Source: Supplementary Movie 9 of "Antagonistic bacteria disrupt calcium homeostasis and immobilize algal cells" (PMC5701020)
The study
The authors examine how the bacterium Pseudomonas protegens interacts with the two-flagellated green alga Chlamydomonas reinhardtii. They test what orfamide A, a cyclic lipopeptide secreted by the bacterium, does to algal cells, and compare several species of flagellate algae.

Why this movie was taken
It is part of the comparison across species and shows Haematococcus pluvialis (strain CCAP 34/8), a flagellate green alga of the class Chlorophyceae. An 18 µl drop of culture (about 3 million cells per ml) was placed on a glass slide, and 2 µl of orfamide A in medium was added to reach 35 µM. No bacteria were added. This is the recording after addition; a separate movie shows the cells before it. By the methods, filming after addition was done at about 30–60 s; the exact start time, frame interval and playback speed are not stated. Single panel, bright-field microscopy, greyscale, no fluorescent marker or stain. Scale bar 100 µm; no clock is printed.

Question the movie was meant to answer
How do H. pluvialis cells move, if at all, after orfamide A has been added?

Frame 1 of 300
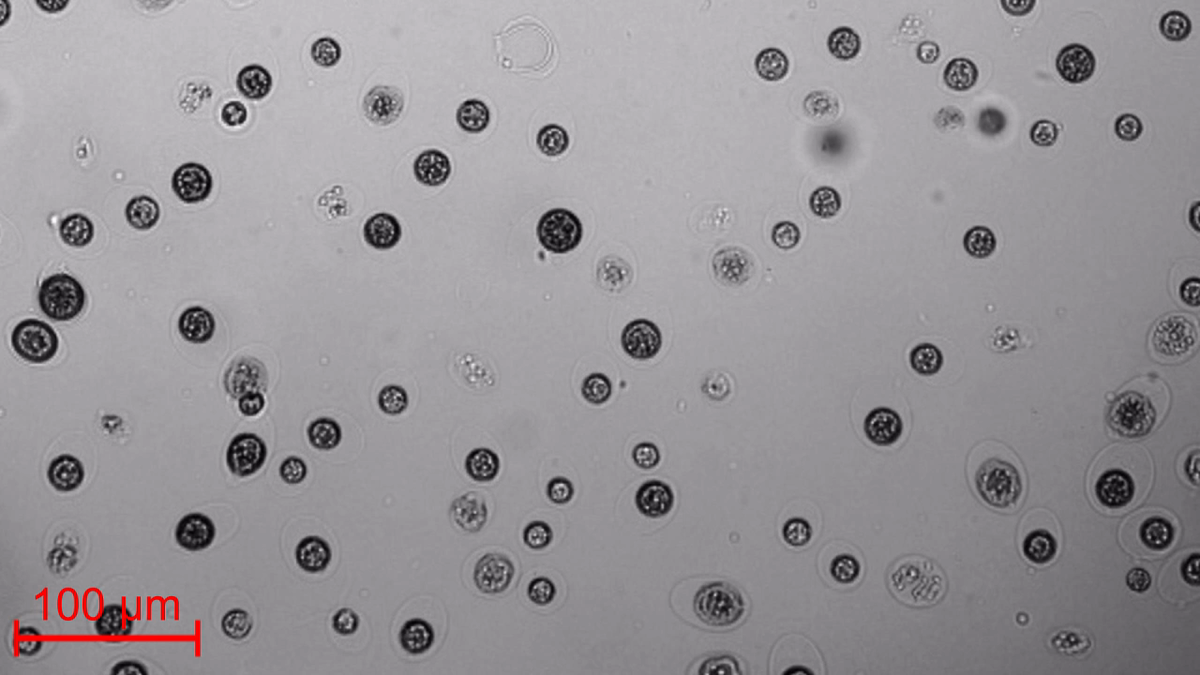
Haematococcus pluvialis swims as a single cell by beating two anterior flagella. In its motile form the protoplast, usually pear-shaped, sits inside a swollen, gelatinous extracellular matrix (PMC4164365), which the flagella cross to reach the water. Beating depends on ATP-driven dynein and is tuned by calcium. In Chlamydomonas, orfamide A upsets calcium balance within about a minute through several TRP-type channels, and the cells shed their flagella (PMC11009677). The experiment asks whether this alga keeps swimming after exposure.

The population already looks rounded and partly damaged. Most protoplasts are compact, dark and nearly spherical, about 13–27 µm across, and many lie off-centre in a faint, much wider envelope, so the matrix boundary persists around a rounded cell body. In the companion recording made before addition, cells are mostly oval or pear-shaped (width to length about 0.85, against 0.97 here) and granular or emptied forms are scarce. Here several cells are pale, swollen-looking or reduced to loose granules, and one envelope near the upper edge seems empty; these cells have probably lost membrane integrity and cytoplasm. Orfamide A is the likely cause of the rounding and damage, though solvent and handling are not excluded for this species. Flagella are not resolved here, and one frame cannot show whether the intact cells are moving.

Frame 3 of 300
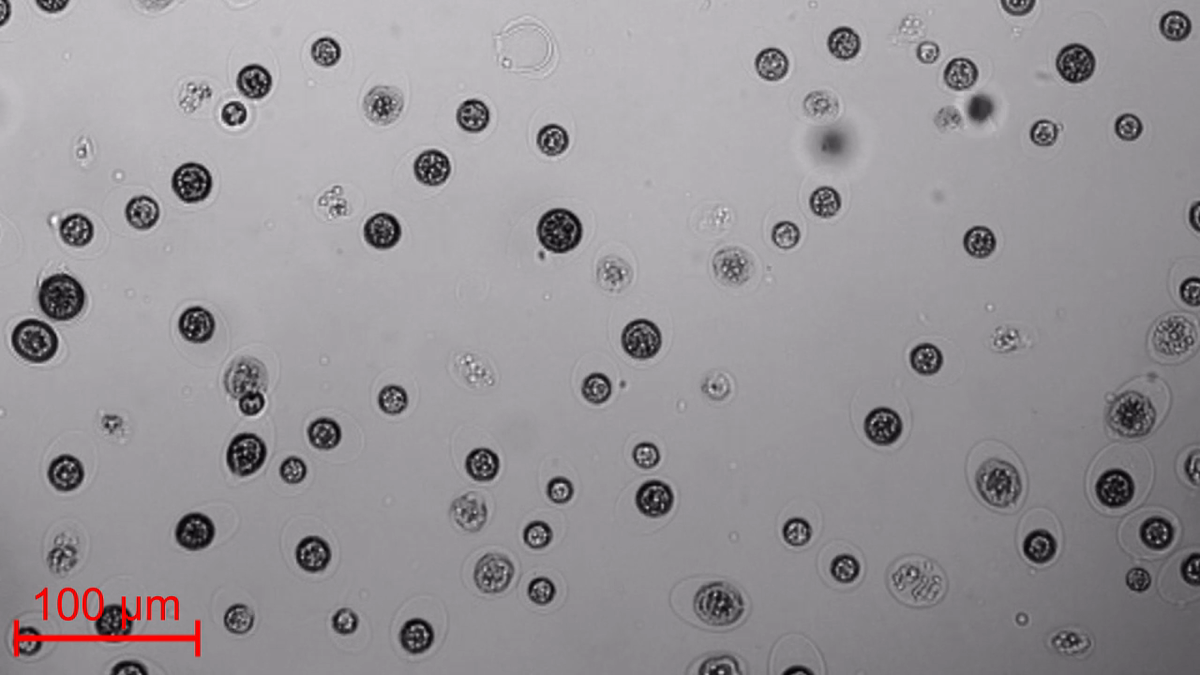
Nearly all the *H. pluvialis* cells stay where they were, but at least one still seems to be propelling itself. This rounded, dark cell, lying outside the focal plane in the upper right, advances steadily by about 9 µm over the two frame steps, roughly half a body width. The pale cell beside it and the other defocused cell nearby keep their positions, which argues against bulk drift. A local current at its depth cannot be fully excluded, but flagellar beating is the likelier cause, so dynein motors and ATP supply probably still work in this cell. Its flagella are not resolved.

One small cell near the lower left shifts by only 2–3 µm, perhaps a weak beat or passive rocking. The intact, dark cells elsewhere are still, but so short an interval cannot separate lost flagella, stopped beating, settling onto the glass or a non-motile state. The damaged cells and their envelopes do not visibly change, so no new lysis occurs here.

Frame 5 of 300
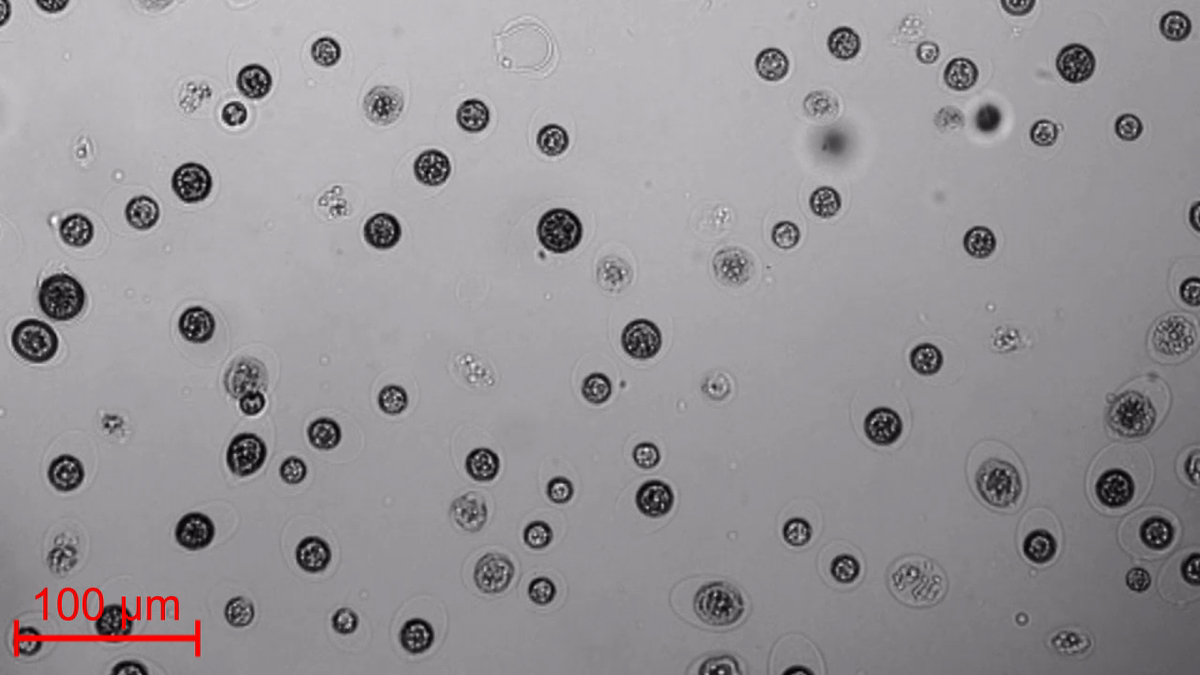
The defocused *H. pluvialis* cell in the upper right keeps swimming, but it turns back on itself. It moves about 2 µm, then reverses and covers about 8 µm, ending within about 2 µm of where it lay at frame 1. Its image changes from dark to paler and back to dark with a bright rim, so it is probably changing depth or rolling as it goes. The pale cell beside it stays put, so a simple current is a poor explanation and flagellar propulsion the better one. The beat still works, but so far it has carried the cell nowhere.

The small cell near the lower left also moves about 4 µm in one consistent direction, while its neighbours do not. This weakens the idea of passive rocking and suggests weak beating, though a brief local flow remains possible. So at least one cell, perhaps two, still has working flagellar motors in orfamide A.

All other intact cells remain still, and no cell or envelope newly bursts. In the companion recording made before addition nearly all cells swim, so this stillness is not the normal state of the culture.

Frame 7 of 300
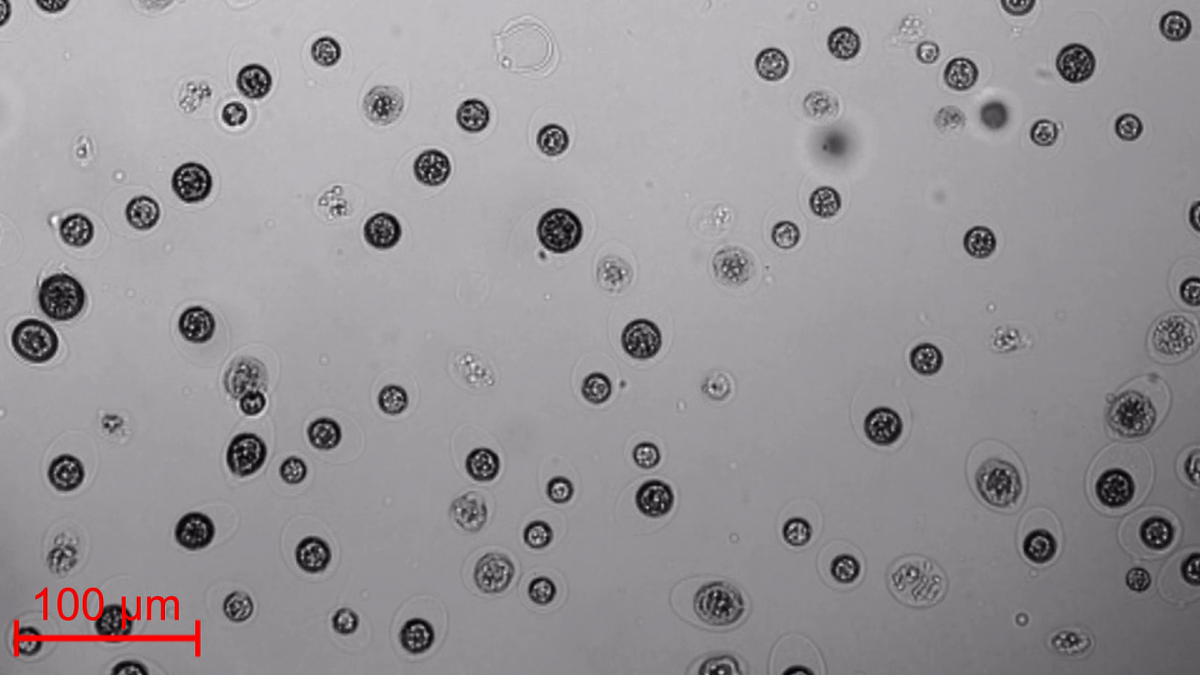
The defocused *H. pluvialis* cell in the upper right keeps beating but is looping rather than travelling. It covers about 6 µm in two roughly equal steps with a sharp turn between them, and at frame 7 it lies only about 4 µm from where it was at frame 1. Its dark, bright-rimmed image fades to an even grey, so it is probably changing depth or tilting as it turns. The short, bent step is therefore better read as one end of a back-and-forth circuit than as weakening of the beat. Unequal drive from the two flagella could bend a path this tightly, but the flagella are not resolved. Its pale neighbour again stays put.

The small cell near the lower left creeps about 3 µm further while its neighbours stay still. This persistence fits slow propulsion, although slow local flow remains possible.

The other intact cells do not move, and no protoplast newly bursts. Seen this soon after orfamide A, the population is almost entirely immobile, with active movement probably confined to one or two cells.

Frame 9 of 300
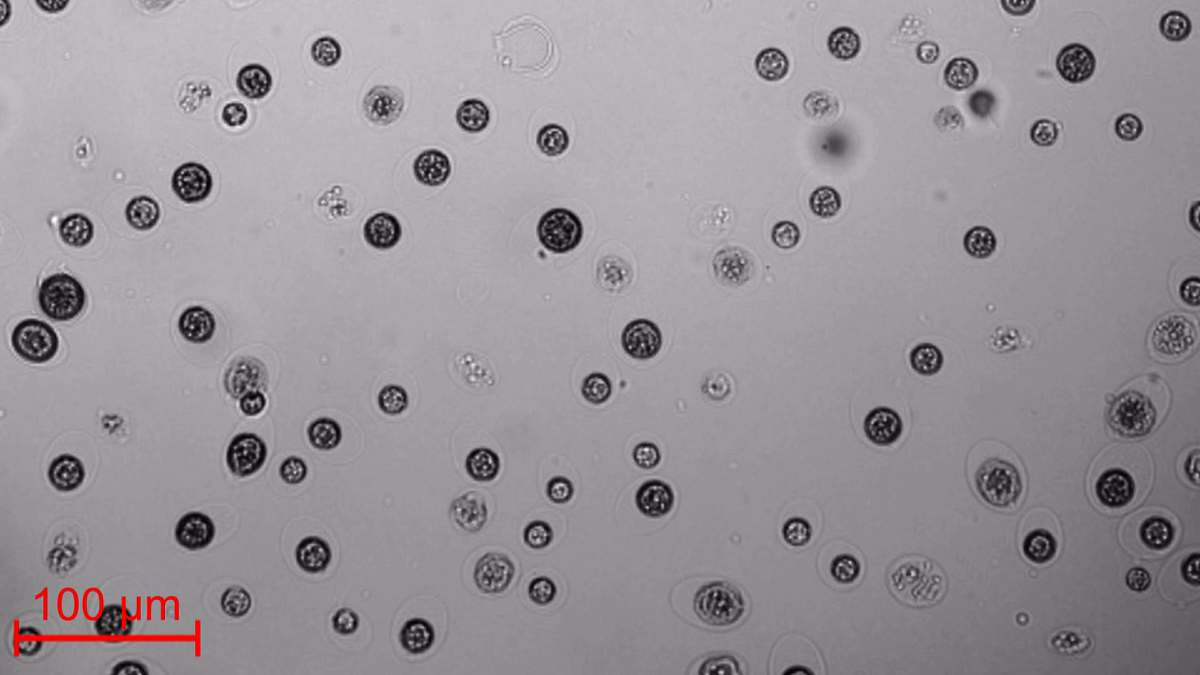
The defocused *H. pluvialis* cell in the upper right has closed a loop in about six frames. It moves roughly 7 µm and then 3 µm in nearly the same direction, which brings it back to within about 4 µm of its frame 3 position. The long and short steps are therefore phases of one repeating circuit about 12 µm long, rather than changes in swimming power. Its body darkens again at the same stage of the circuit, as if it tilts or changes depth once per turn. Such tight looping in open fluid fits unequal drive from the two flagella, or only one working, though tethering is not excluded. The pale cell beside it still does not move. A faint line beside the body in the last frame could be a flagellum or the edge of its matrix; it is too indistinct to tell.

The small cell near the lower left moves another 3 µm, and its direction has begun to curve, so propulsion on a wide arc now fits better than flow. All other intact cells stay motionless, and no protoplast or envelope visibly changes, so there is no sign of new lysis.

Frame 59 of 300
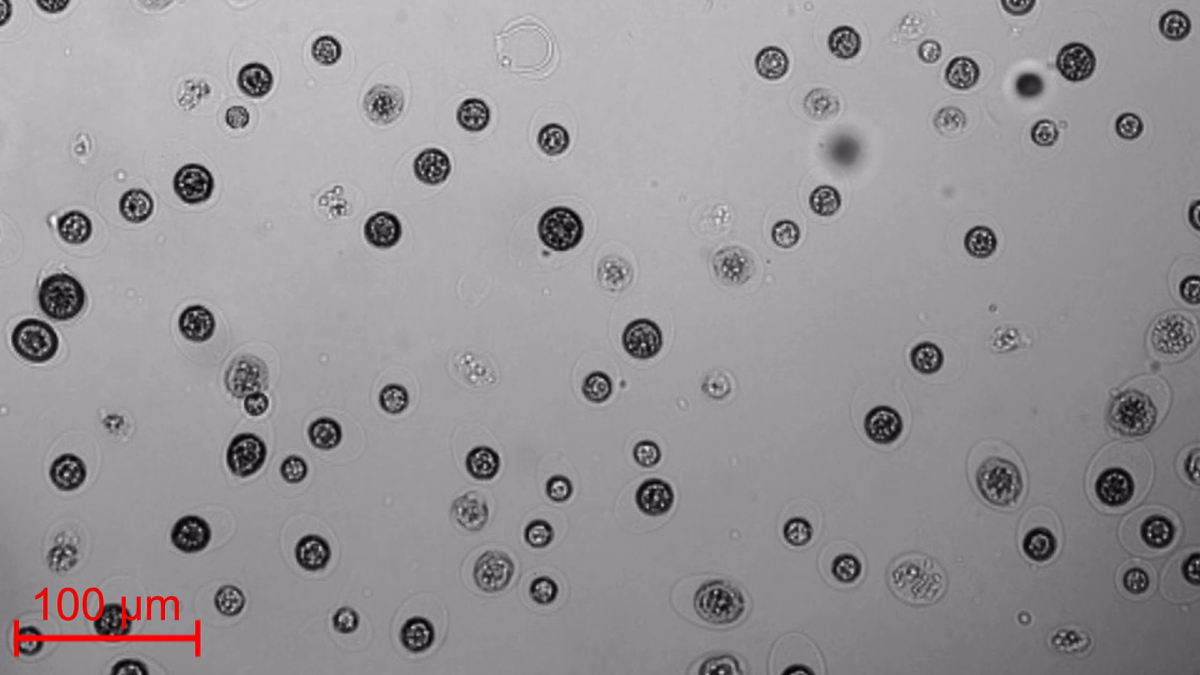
The few *H. pluvialis* cells still moving near the focal plane circle rather than cruise. The small cell near the lower left first takes a slow turn, about 36 frames per revolution, that lasts to about frame 41. It then reverses direction and speeds up, completing loops about 12 µm across in roughly eight frames. A switch of direction and a four- to five-fold faster turn cannot be passive flow, so its flagellar drive has changed. Its faint oval envelope swings round with the protoplast, the long side always facing away from it, so the whole cell spins in place as one body rather than revolving inside its envelope. In Chlamydomonas, cells left with one flagellum orbit and spin like this (PMC9695637).

The defocused upper-right cell has shifted only about 27 µm since frame 9 and keeps retracing a flattened path 10–12 µm long every six frames, alternating between dark and ring-like as it tilts or changes depth. Unequal beating or loss of one flagellum could trap both cells; an effect of orfamide A is possible but unproven.

A strongly blurred cell crosses the upper left corner between about frames 23 and 36 at about 6 µm per frame, so some cells at another depth still swim freely. Almost all other intact cells hold position. A small cell near the upper left loses contrast, probably by coming to a different depth; no cell visibly bursts.

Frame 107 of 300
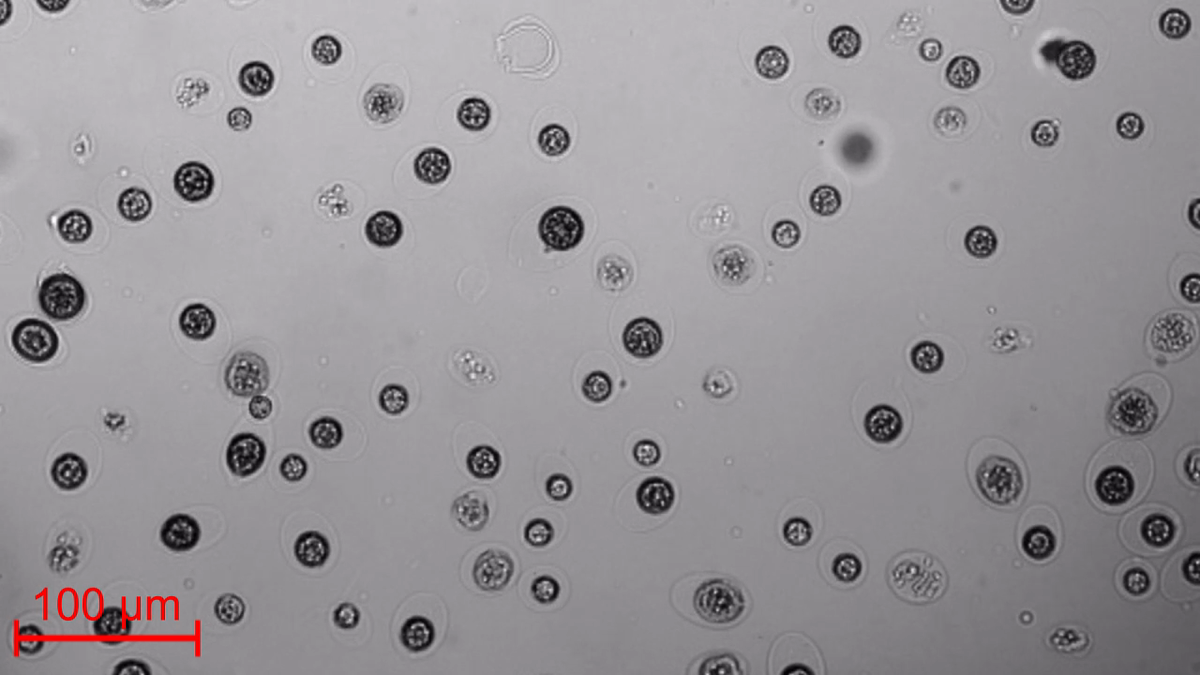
The two circling *H. pluvialis* cells stay active but make little headway, so flagellar motors and ATP supply persist while straight swimming is lost. The small lower-left cell still completes a loop about 14 µm across in eight frames, in the same direction and with its centre only about 5 µm displaced. Its oval envelope turns with the protoplast, so the whole cell is spinning in place. The steady pace argues against fading beat power and fits constant unequal beating, one working flagellum, or a tether. The upper-right cell has shifted about 20 µm on average while repeating its back-and-forth every six frames, and it now overlaps a still, focused cell in projection; contact cannot be judged.

A small cell next to the swollen one at centre-left loses much of its bright halo and dark rim, as a cell settling to another depth would; permeabilisation could look similar. One dark protoplast near the lower left shifts about 6 µm together with its envelope, so it drifts as a whole. A blurred cell elsewhere moves about 7 µm smoothly, without wobbling, probably also by slow drift. Nearly all others remain immobile, without visible bursting.

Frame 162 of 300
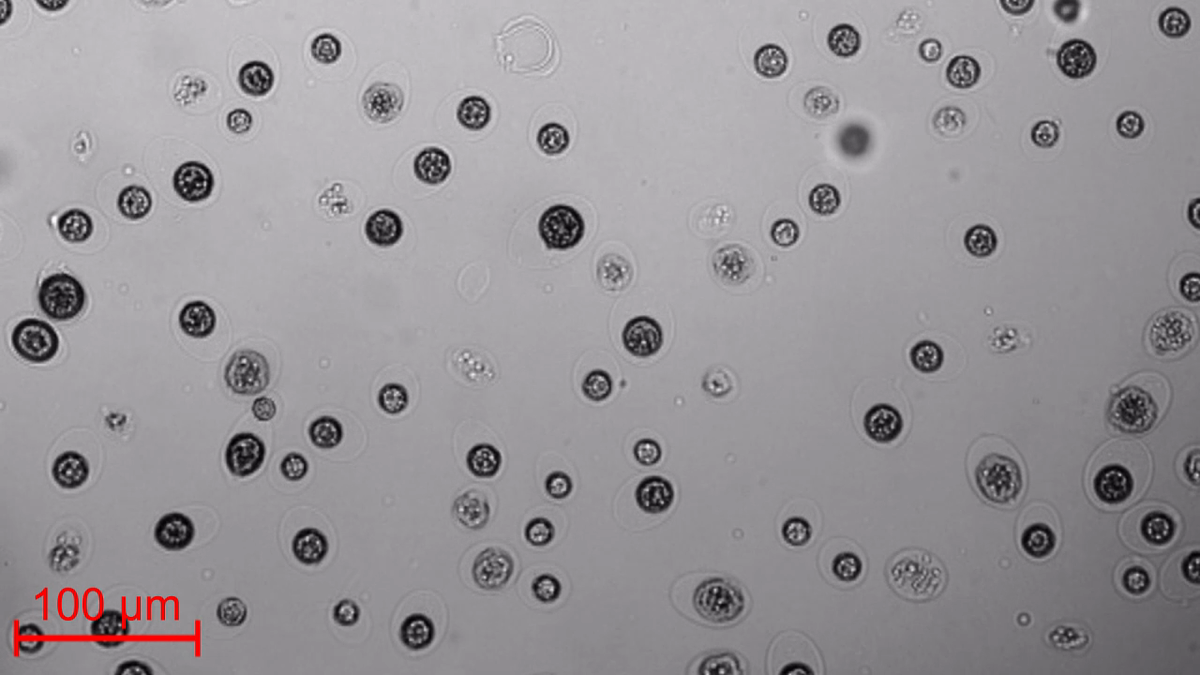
Some *H. pluvialis* cells still power movement, so orfamide A has not stopped every flagellum, although the population remains essentially immobilised. The small lower-left cell still takes about eight frames per loop, about 14 µm across. Flagellar drive therefore shows no measurable decline since its fast spinning began. Its envelope keeps turning with the protoplast, and the centre of the loop wanders a few micrometres. Spinning by unequal flagella or a single flagellum explains this better than a rigid anchor, though a loose tether remains possible.

The upper-right cell has come clear of the focused cell it overlapped and, averaged over its wobble, lies about 25 µm further on, close to the upper edge of the view. It was therefore not permanently stuck there. It still swings 8–10 µm to and fro as it advances, so it retains propulsion but makes little headway.

The small cell beside the swollen one at centre-left has lost more of its rim and internal contrast while barely moving. Progressive permeabilisation is plausible, but a change in depth could look similar. A few other cells shift only 3–4 µm, probably by drift. No cell visibly bursts, and none of the still cells resumes swimming.

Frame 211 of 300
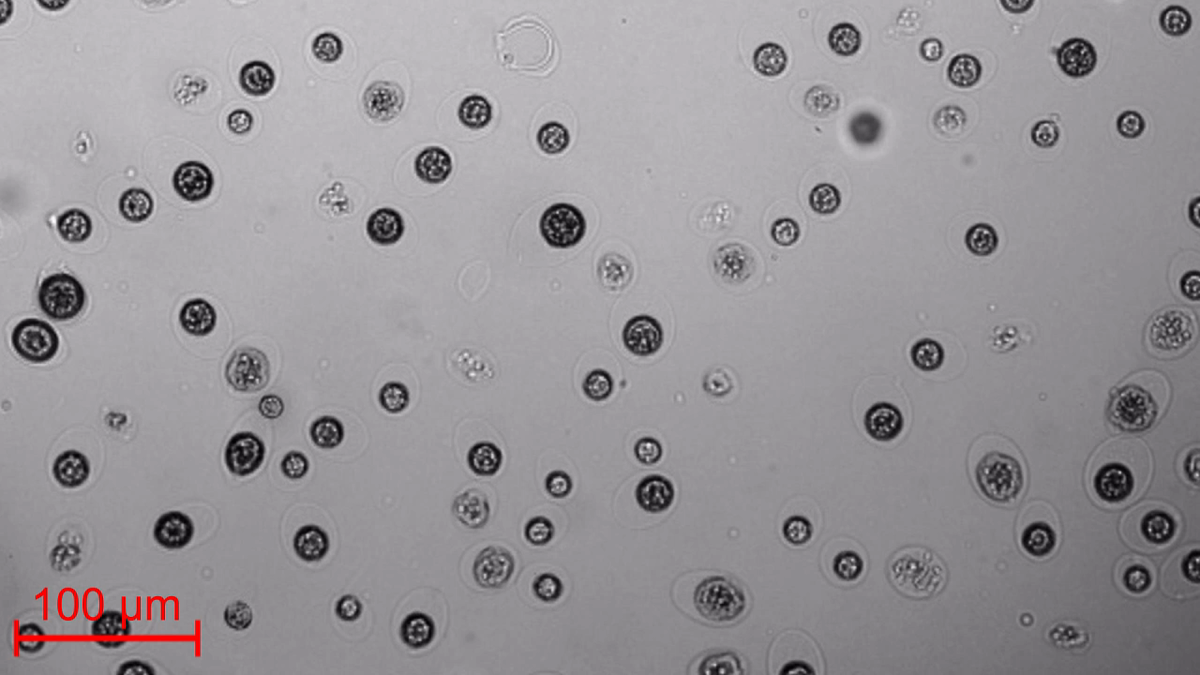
The wobbling upper-right *H. pluvialis* cell leaves the field still beating. It works its way to the upper edge, swings in and out of view every five or six frames, and is last seen there at about frame 210. No arrest of this cell is recorded; its beat outlasts most of the recording so far.

The blurred, dark cell that remains in the upper right is a different one, which has never wobbled. It moves about 10 µm smoothly from its frame 162 position, as a passive cell carried slowly by fluid would. Its body stays dark, so it is immobile without visible leakage.

The small lower-left cell keeps looping about 14–16 µm across in eight to nine frames, with its centre displaced about 6 µm, so its drive persists.

The small cell beside the swollen one stays pale and shifts only about 4 µm. No cell bursts and no still cell recovers. Motility near the focal plane is now represented by the looping cell alone, but because a swimmer has left rather than stopped.

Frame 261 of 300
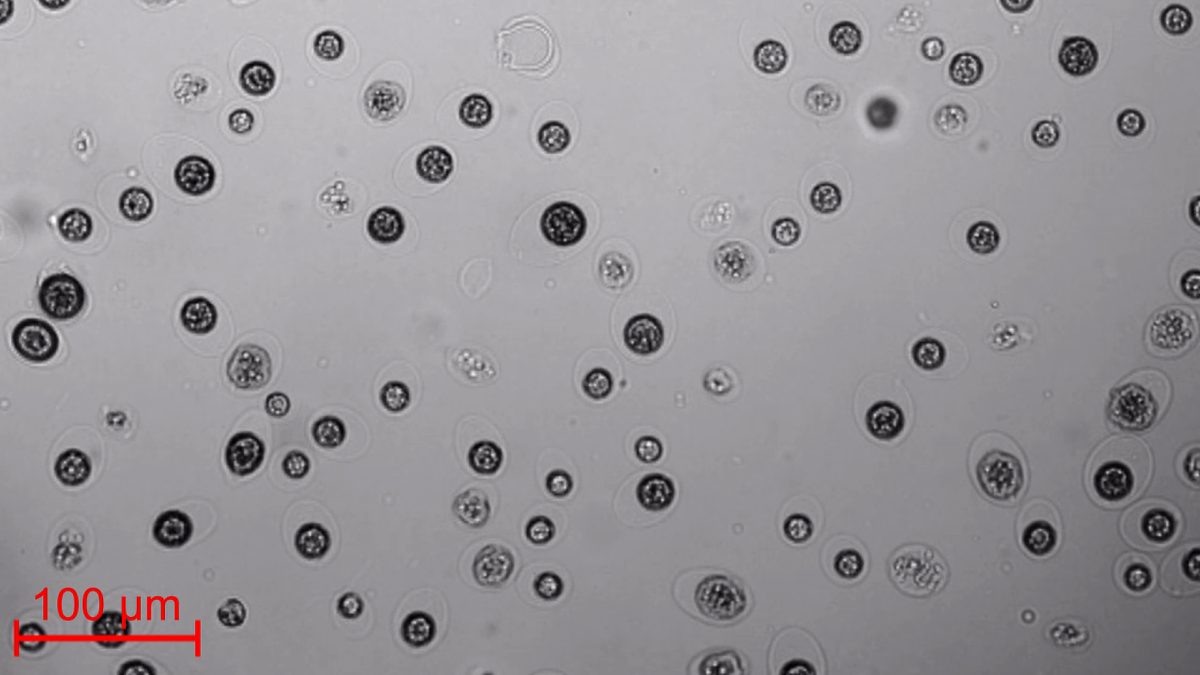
The *H. pluvialis* population near the focal plane remains immobilised. The blurred upper-right cell, which never wobbled, shifts about 12 µm without turning or tilting. A small faint particle beside it at a similar blur moves by nearly the same distance in the same direction, so slow fluid flow carries both and this cell is not propelling itself. Its slightly sharper outline suggests movement toward the focal plane, and its body stays dark, so there is no visible lysis.

The small lower-left cell still completes a loop of about 15 µm in roughly eight frames around nearly the same centre. Its dynein-driven beating therefore remains supplied with ATP, so sensitivity to orfamide A or exposure may vary between cells.

Other depths are not fully still. A strongly blurred cell sweeps along the lower edge at about frames 220–225, covering roughly 10 µm per frame, and another blurred cell dips into view there at about frames 254–258. The first is far faster than the drift, so free swimmers probably persist out of focus.

The small cell beside the swollen one shows a somewhat clearer rim again, which favours a depth change over permeabilisation. No cell bursts, and no immobile cell resumes swimming.

